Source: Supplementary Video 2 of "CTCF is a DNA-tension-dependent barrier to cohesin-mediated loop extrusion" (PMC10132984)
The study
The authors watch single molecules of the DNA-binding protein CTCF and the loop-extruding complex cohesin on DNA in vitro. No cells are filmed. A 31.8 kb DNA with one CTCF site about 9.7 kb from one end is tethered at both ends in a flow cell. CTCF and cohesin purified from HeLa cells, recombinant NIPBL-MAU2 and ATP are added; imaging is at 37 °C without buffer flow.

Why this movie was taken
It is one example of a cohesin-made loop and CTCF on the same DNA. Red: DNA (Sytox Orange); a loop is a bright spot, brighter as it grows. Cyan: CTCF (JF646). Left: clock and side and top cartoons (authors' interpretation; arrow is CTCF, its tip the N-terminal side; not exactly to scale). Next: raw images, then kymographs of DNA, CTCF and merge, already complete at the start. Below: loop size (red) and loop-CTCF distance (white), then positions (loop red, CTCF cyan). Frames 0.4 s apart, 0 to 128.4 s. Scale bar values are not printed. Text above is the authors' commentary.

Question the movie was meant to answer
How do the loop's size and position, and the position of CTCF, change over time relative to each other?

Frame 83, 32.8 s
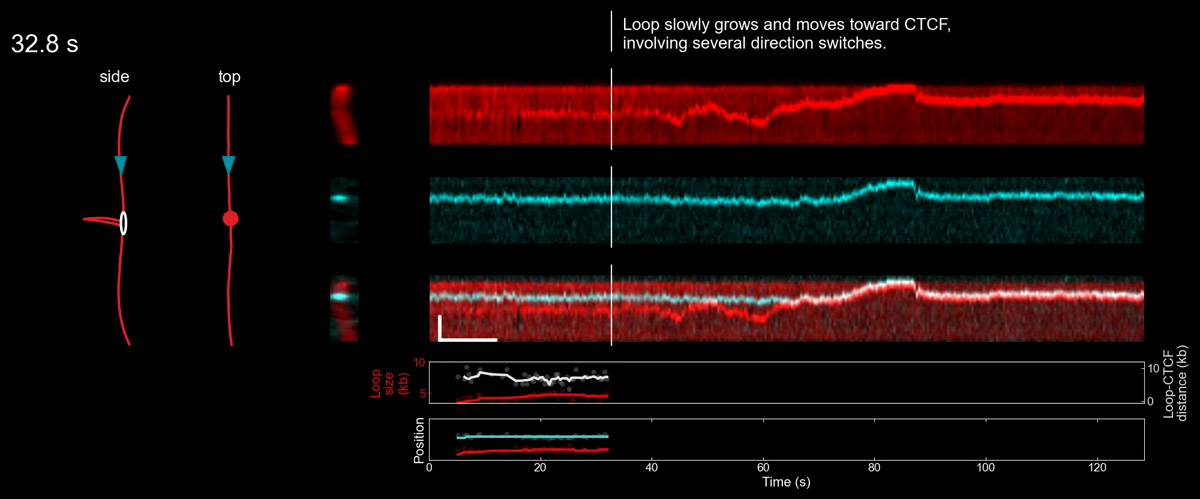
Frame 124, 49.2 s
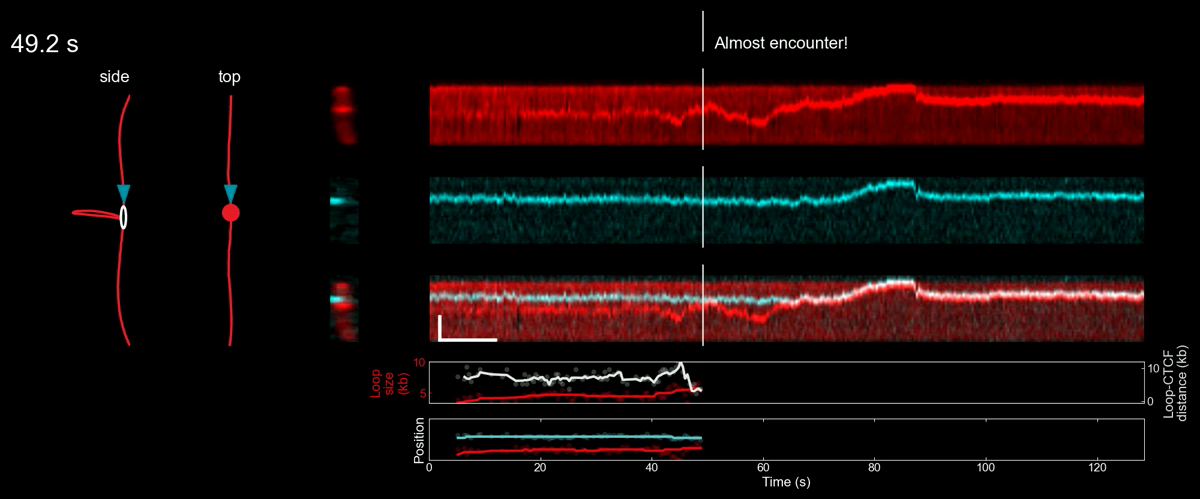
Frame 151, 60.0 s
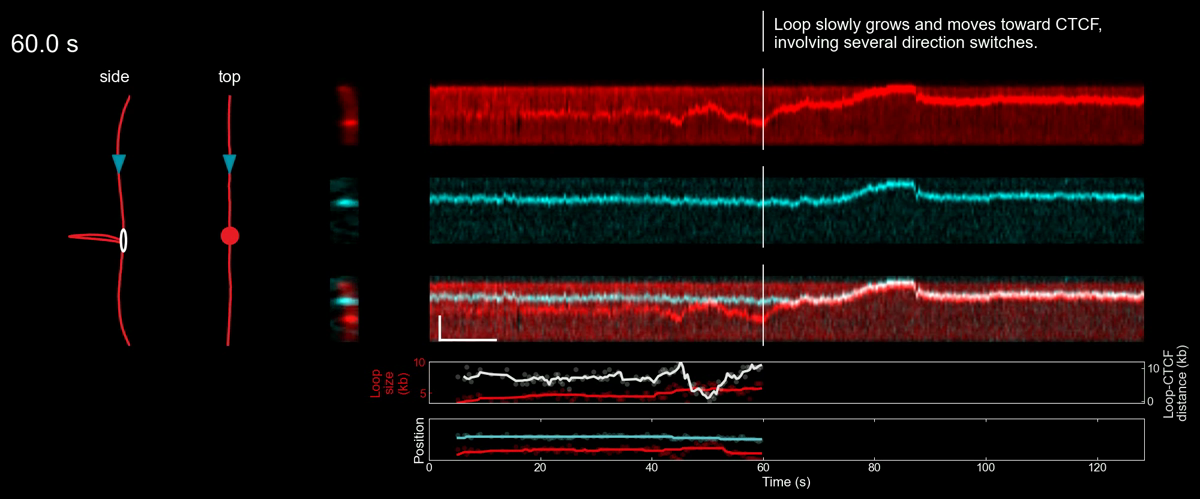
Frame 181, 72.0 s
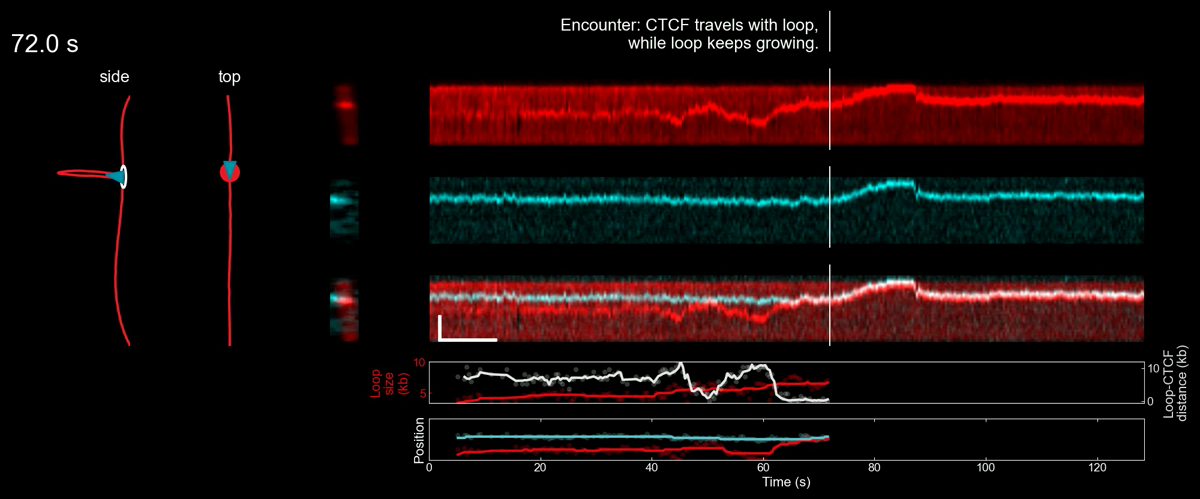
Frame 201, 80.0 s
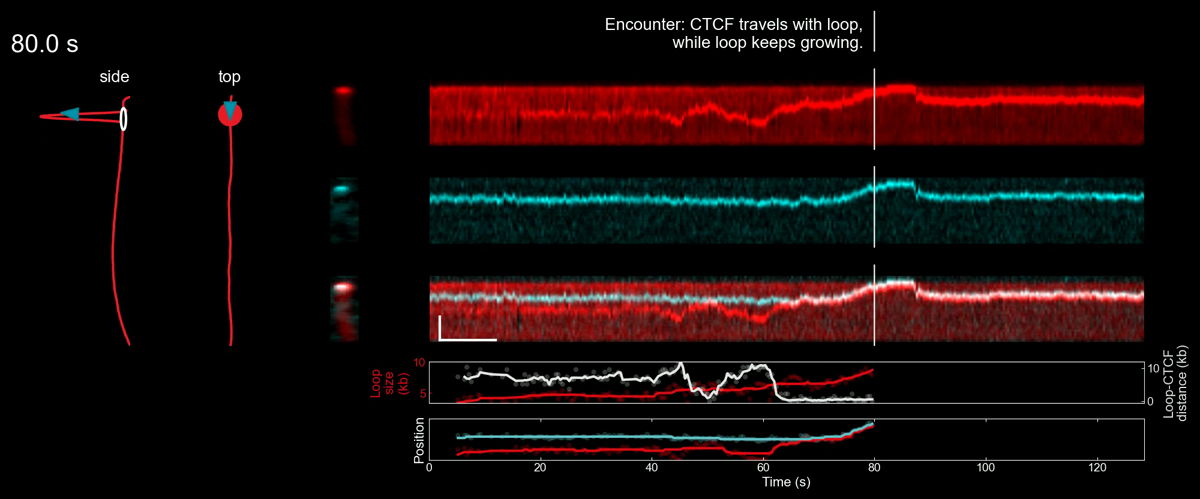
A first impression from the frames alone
The loop moves several kilobases back and forth with almost no growth. Seen: between about 40 and 66 s the DNA kymograph swings out, in, out and in again. The loop-CTCF gap changes by 7-10 kb while loop size rises only from about 4.5 to 6.5 kb. CTCF stays nearly still, so this is not drift of the whole molecule. Follows from fixed ends: DNA gained on one side of the loop must be nearly matched by DNA released on the other. Known: human cohesin is reported to extrude at about 0.5-1.0 kb/s, but some returns here reach about 2 kb/s or more. Inference: cohesin may keep both legs of the loop while DNA slides through, or reel on one side while slipping on the other. It could thus search DNA for CTCF without a net change in loop size.

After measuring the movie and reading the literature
DNA loop slides kilobases, keeping nearly its size
In one molecule, a DNA loop made by cohesin moved back and forth by about 6 kilobases in three successive runs while staying nearly the same size, one side of the DNA gaining what the other lost; most large loop movements in the paper's other movies also changed the loop's size.

Does cohesin move its loop along DNA without changing its size? In this one molecule, in 3 of 4 legs between 41 and 66 s, it very nearly does. What moves it is untested: cohesin is not labelled here and there is no ATP control.

I measured the arm above the loop, the loop, and the arm below. From 44 to 66 s the loop base swung three times across about a quarter of the molecule. Each time one arm lost 5 to 7 kb and the other gained almost the same, while the loop changed by 0.3 to 0.7 kb. The arms mirror each other (r = -0.86) and CTCF did not follow. Synthetic loops of fixed size were recovered correctly at all positions, so the fit does not create the match.

Several results limit this. The first leg, 41 to 45 s, includes about 2 kb of growth. The loop shrinks by about 1.2 kb on its slow way out, as the authors' legend says. An automatic leg finder passes 2 of 5 legs in this movie, because it joins the third swing to the later growth. With the same rule, Video 1 passes 0 of 5 legs, Video 3 0 of 3, Video 4 1 of 2, and Video 5 has no large leg. So large movements with opposite arm changes are common, but a near-constant loop is not. The larger excursion in Extended Data Fig. 4a also shows changing loop size.

On cause, the moving loop base resembles a diffusing particle with D of 1.0 to 1.6 kb2/s, about ten times or more its mobility earlier. Its runs are slightly too persistent for pure diffusion, at borderline significance. Whole legs run at 0.7 to 1.0 kb/s, an ordinary extrusion rate, and the fastest stretches lie within the published spread. Passive sliding and reeling matched by slip therefore both remain. A supercoil or slack bunch is unlikely, since the spot persists, grows and carries CTCF with it.

The paper plots these events and names retraction and direction switching, leaving details to a later study. That study was not available to me, but a preprint I opened says loop sliding, free diffusion and slipping were observed in it. The finding is real but known in kind. What is left is the balance between the arms in one molecule. Three swings cannot show that cohesin searches for CTCF in this way.

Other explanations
1. Reeling on one side matched by slip on the other (about 35%; inside the class above). For: leg averages of 0.74-1.03 kb/s match extrusion rates in ED Figs. 9i and 10; growth, dip and persistence; loop-size changes in other movies. Against: near-exact match over three reversals needs the two to be coupled. The 1.7-1.9 kb/s stretches are high but within the published spread, which reaches about 2 kb/s, so speed does not exclude it.
2. Whole-molecule drift or focus (under 2%). Against: CTCF does not follow; arms change oppositely.
3. Smoothing or fitting artefact (under 2%). Against: visible in raw frames; synthetic control unbiased. The authors' smoothing hides one swing in their position trace.
4. Travelling supercoil or slack bunch (about 5%). For: would conserve arm plus arm; cohesin unlabelled. Against: biotin only from PCR primers, so lasting twist is unlikely (inference); the spot is compact, persists, grows and carries CTCF.
5. One loop lost, another formed (about 3%). Against: continuous spot.
6. Uneven tension or sticking (about 3%). Against: upper to lower density ratio about 1.2-1.6 through all swings.

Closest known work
Nearest opened: PMC13370939 (2026 preprint; passages opened). It says loop sliding was observed in Barth et al. 2025 and that growth is interrupted by 'periods of free diffusion and slipping'. Same: loop base moving along DNA without growth. Differs: simulations, no CTCF. Left as new: only the arm-by-arm balance for this molecule.
Barth et al., Cell 2025 (doi 10.1016/j.cell.2024.12.020): not found in the index, not opened; known only through that citation. It appears to be the study announced in the source paper (inference).
PMC10132984 (source, opened): plots the events, names retraction and direction switching; no arm balance.
PMC7316503 (passages opened): measures arms and loop position in Xenopus extract; symmetric cohesin, no switching at its time resolution.
PMC10132971 (passages opened): Smc5/6 without a loop translocates or diffuses; not loop sliding.
PMC12358912 (passages opened): cites Barth 2025; nothing on sliding in the passages returned.

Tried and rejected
First tracker locked onto the bright upper DNA end before 50 s; discarded. CTCF position as a second ruler for loop size gave impossible negative sizes (channel offset, uneven illumination), so it serves only as a stillness check. Persistence test against simulated diffusion was borderline. My earlier statement that 2 of 4 other movies repeat the finding clearly rested on hand-chosen windows; a fixed rule gave 1 of 4. Tracks before about 17 s are unreliable because the loop is faint.

